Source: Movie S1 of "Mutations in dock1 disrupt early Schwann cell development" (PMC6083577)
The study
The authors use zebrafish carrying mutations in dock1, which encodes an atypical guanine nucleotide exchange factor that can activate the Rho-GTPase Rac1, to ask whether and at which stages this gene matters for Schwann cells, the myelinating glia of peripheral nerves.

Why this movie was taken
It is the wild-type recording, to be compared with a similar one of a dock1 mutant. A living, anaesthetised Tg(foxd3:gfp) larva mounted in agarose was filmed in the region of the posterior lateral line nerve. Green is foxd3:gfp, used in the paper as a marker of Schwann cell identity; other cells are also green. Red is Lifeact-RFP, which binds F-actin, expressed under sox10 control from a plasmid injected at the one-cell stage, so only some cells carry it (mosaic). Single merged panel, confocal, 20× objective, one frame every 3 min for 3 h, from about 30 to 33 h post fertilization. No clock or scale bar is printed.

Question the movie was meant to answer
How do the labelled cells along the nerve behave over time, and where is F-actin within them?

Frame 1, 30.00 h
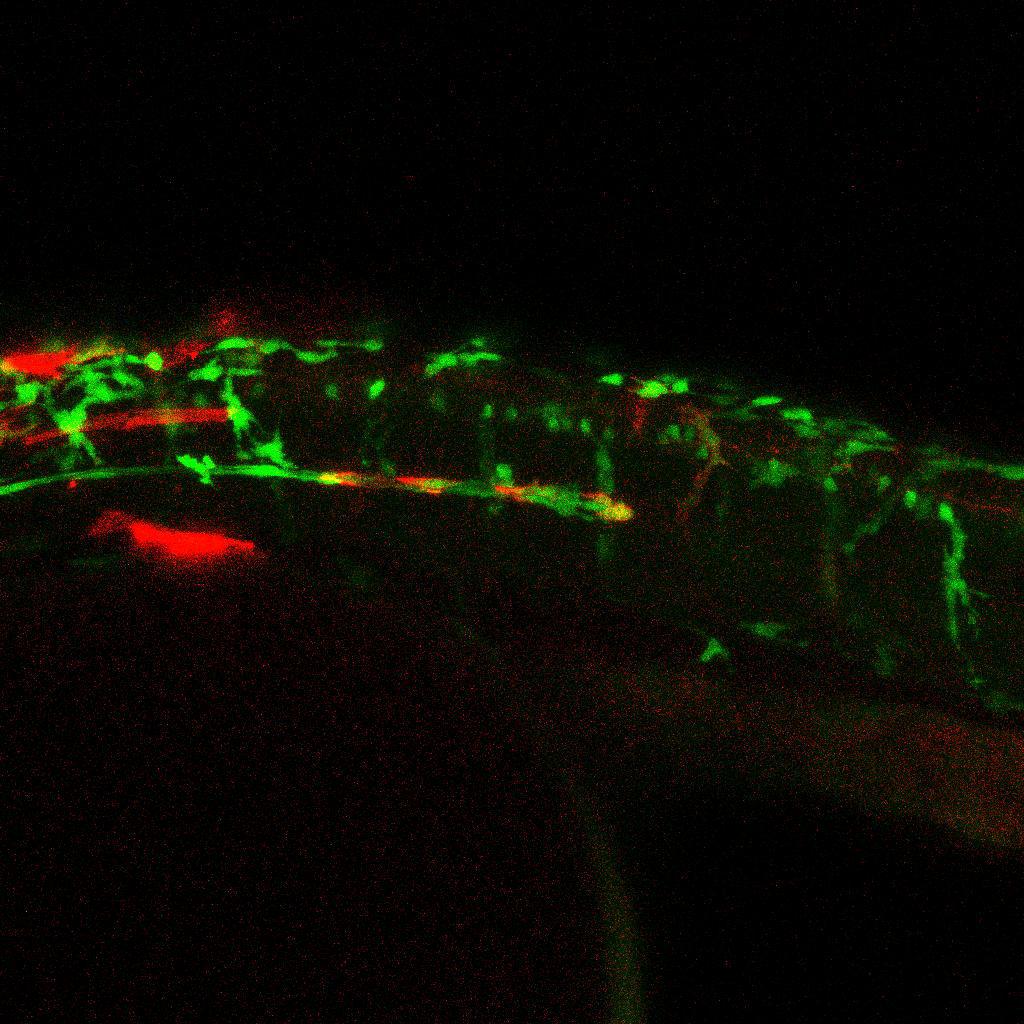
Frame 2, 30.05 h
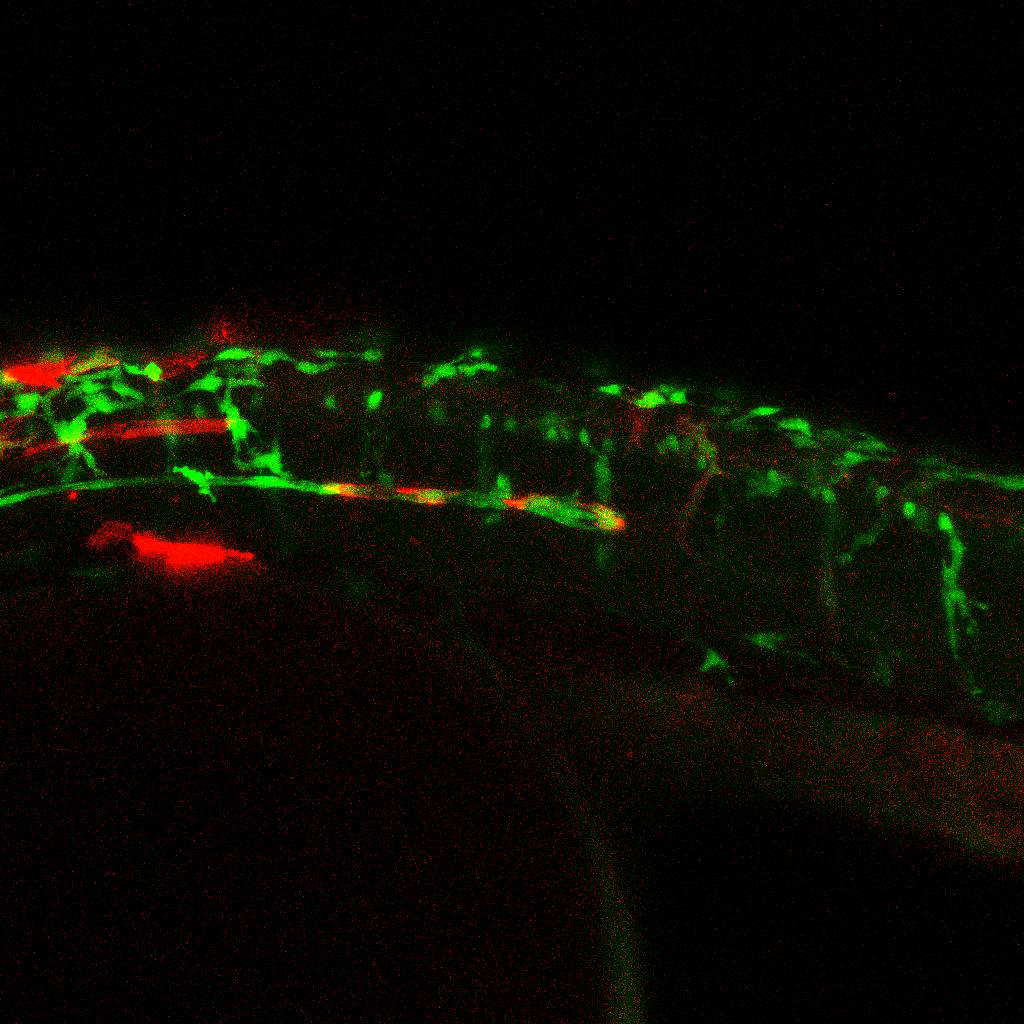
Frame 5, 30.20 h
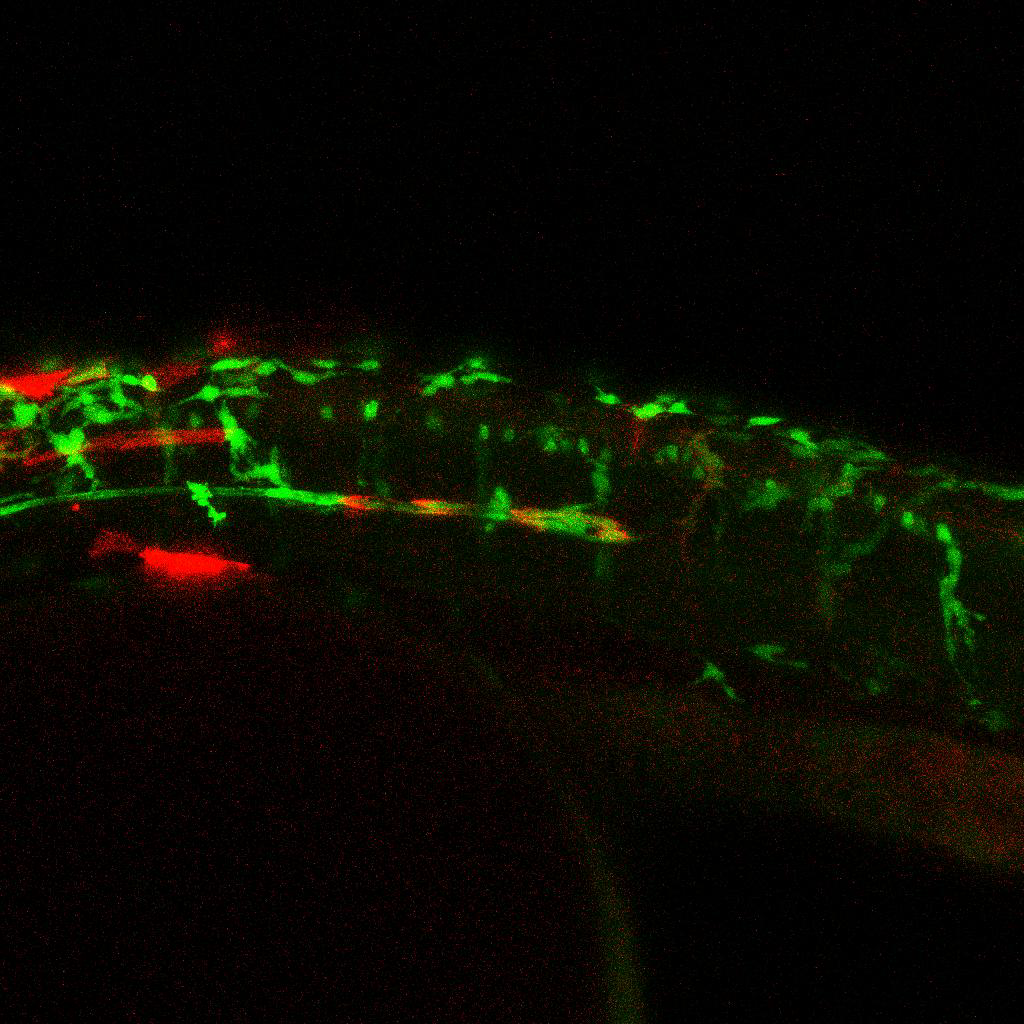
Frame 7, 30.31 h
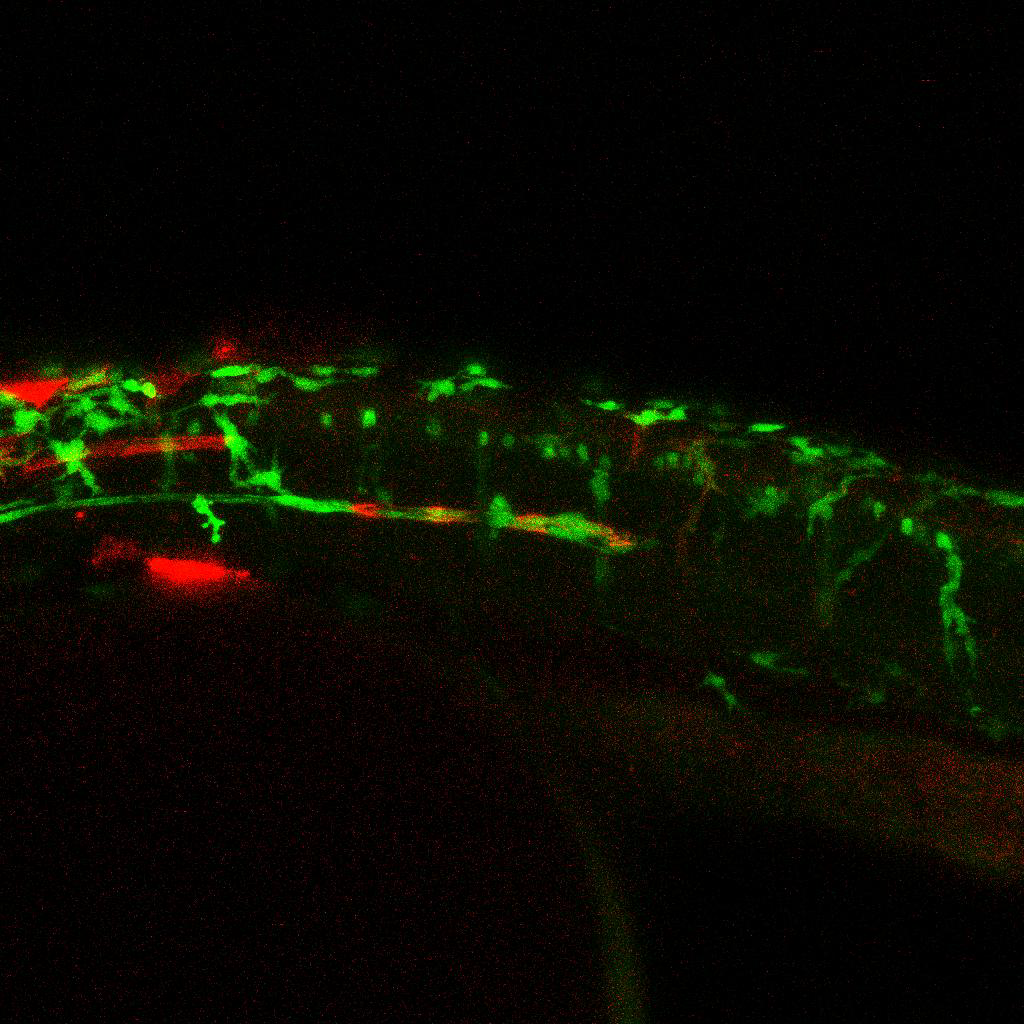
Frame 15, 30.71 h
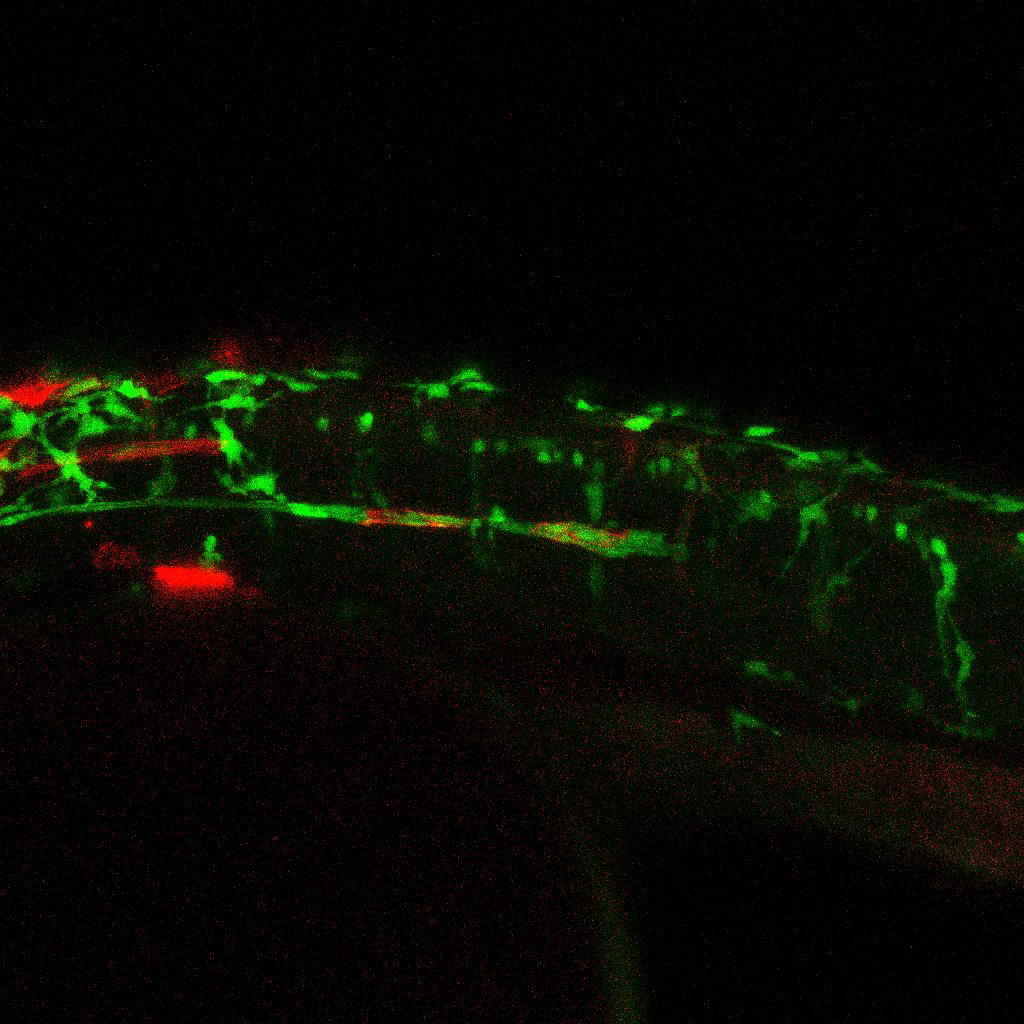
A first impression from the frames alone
Possible leader exchange: the marked front cell stays at one column for over an hour while an unmarked part passes it. Seen: the marked distal end stays beside one column until about 31.3 h while GFP-only material thickens along its ventral side, becomes lobed ahead of it and then stretches far tailward. The marked end later covers about one segment in 0.8 h. Inference: a neighbour lacking the plasmid slides past and takes the lead, so the tip position may not be fixed. The alternative, one cell making a protrusion too poor in Lifeact to detect, would mean the working front holds little F-actin and would be equally notable.

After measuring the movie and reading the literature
Unmarked cell passes a stalled front nerve cell
In one wild-type zebrafish larva, the marked cell at the front of the glia migrating along the lateral line nerve stops for about 80 minutes while what appears to be a separate, unmarked neighbour moves out ahead of it.

What could not be tested comes first: there is no single-cell membrane label, no lineage marker and no second wild-type larva. The count is one event in one wild-type larva, and none in the one mutant movie.

At 30 h the foremost cell of the green column is marked with Lifeact. After drift correction its tip stays at x=624-640 for about 1.3 h while its rear shortens towards it. It then advances about 105 px, nearly one column spacing, in 0.8 h. The reader's description of the stall and the later advance holds.

During the stall, green material without clear Lifeact grows ahead: a thin process at frames 5-7, a ventral strand at 9-14, then a lobed front and a long process by 24. The bright GFP peak moves from x=657 at frame 25 to 777 at 33. At frames 34-37 the body ahead is almost detached: gap GFP is 39-47 against 177-202 in the body, with a thin thread left.

One cell or two? The source paper places F-actin at the back of these cells, and its stills show weaker Lifeact in front. A red-poor front of the marked cell is thus a fair rival early on. Its red per GFP is even slightly higher than in unmarked glia until frame 34. Later the rival fails: the detached body matches unmarked glia, while the marked cell makes its own weak but detectable red process behind it (18-21 above background). Two cells by frame 34 is the better reading.

Two points stay open. Where the overtaker began is hidden in continuous green. And separate weak peaks stood at x=748-775 before the bright peak arrived, where processes of a dorsal and a column cell touch the tip. So another crest cell may have supplied part of the body. After frame 50 green peaks shift back towards the marked tip while other processes remain ahead; whether this is the same cell returning is unresolved. Why the marked cell stalls is untested.

The paper does not mention the event; Fig 4 is cropped at the marked tip and ends at 77 min. The nearest paper opened shows the same kind of event in neural crest: cranial leaders hold the front about 78 min, and trunk leaders were overtaken in 3 of 30, after long stalls. What is left as new is a single instance on the lateral line nerve, and earlier papers on these glia could not be checked.

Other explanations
1) One cell with a Lifeact-poor front. For: the paper reports F-actin at the cell back; in the mutant the front marked cell has green ahead of a compact red rear; the early front has a red/GFP ratio above unmarked glia. It may explain part of f7-24. Against: the later detached body and the separate weakly red process. 0.15 for the whole event.
2) A dorsal or column foxd3+ crest or pigment-lineage cell supplies the body ahead. For: a dorsal cell's processes touch the front at f21-32 and a column cell from f30; separate peaks stood at 748-775 before the bright peak arrived; star shape like a stray cell that leaves the nerve. Against: the bright peak moves outward from x=657. 0.22.
3) Division of the marked cell. For: compact rounded red body at f27-28. Against: green front precedes it by an hour, and no paired red daughters. No nuclear marker, so not formally tested. 0.04.
4) Artefact (drift, bleaching, focus, depth overlap). Registration and internal red controls argue against; depth layering cannot be resolved in one merged plane. 0.03.

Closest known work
Nearest: PMC4893160 (opened). Zebrafish cranial crest cells exchange places; front position held 78.4 +/- 67.6 min, 2 of 38 keep the lead. Trunk crest leaders keep it in 27 of 30; 3 exceptions stalled very long before division and were overtaken. Same: a crest-derived front cell stalls and is passed. Different: crest streams, not cells on a nerve. What is left as new: one instance at the tip of lateral line nerve glia.
PMC9129880 (opened): altering Notch lets followers overtake trunk crest leaders; perturbed crest.
PMC6083577 (source, opened): same movie, not mentioned.
PMC3241675, PMC3445819 (opened): Schwann cells on axons, distance of leading cell; returned passages have no exchange.
PMC3522601, PMC3957165, PMC4214607: search abstracts only; no leader identity there. Early lateral line glia time-lapse papers were not found by the searches and may show such events.

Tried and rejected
Drift as cause of the stall (registered; stall remains). Bleaching as cause of missing red (marked cell still 39-84 above background while the front is at 4-8). Mitosis (no paired daughters seen; no nuclear marker). Mutant as replicate (no exchange). A fixed GFP-front threshold jumped between bodies after f31 and was replaced by peaks, which are also multiple from f30. Permanent or clean return of the lead: dropped, as peaks after f46 cannot be assigned to cells.

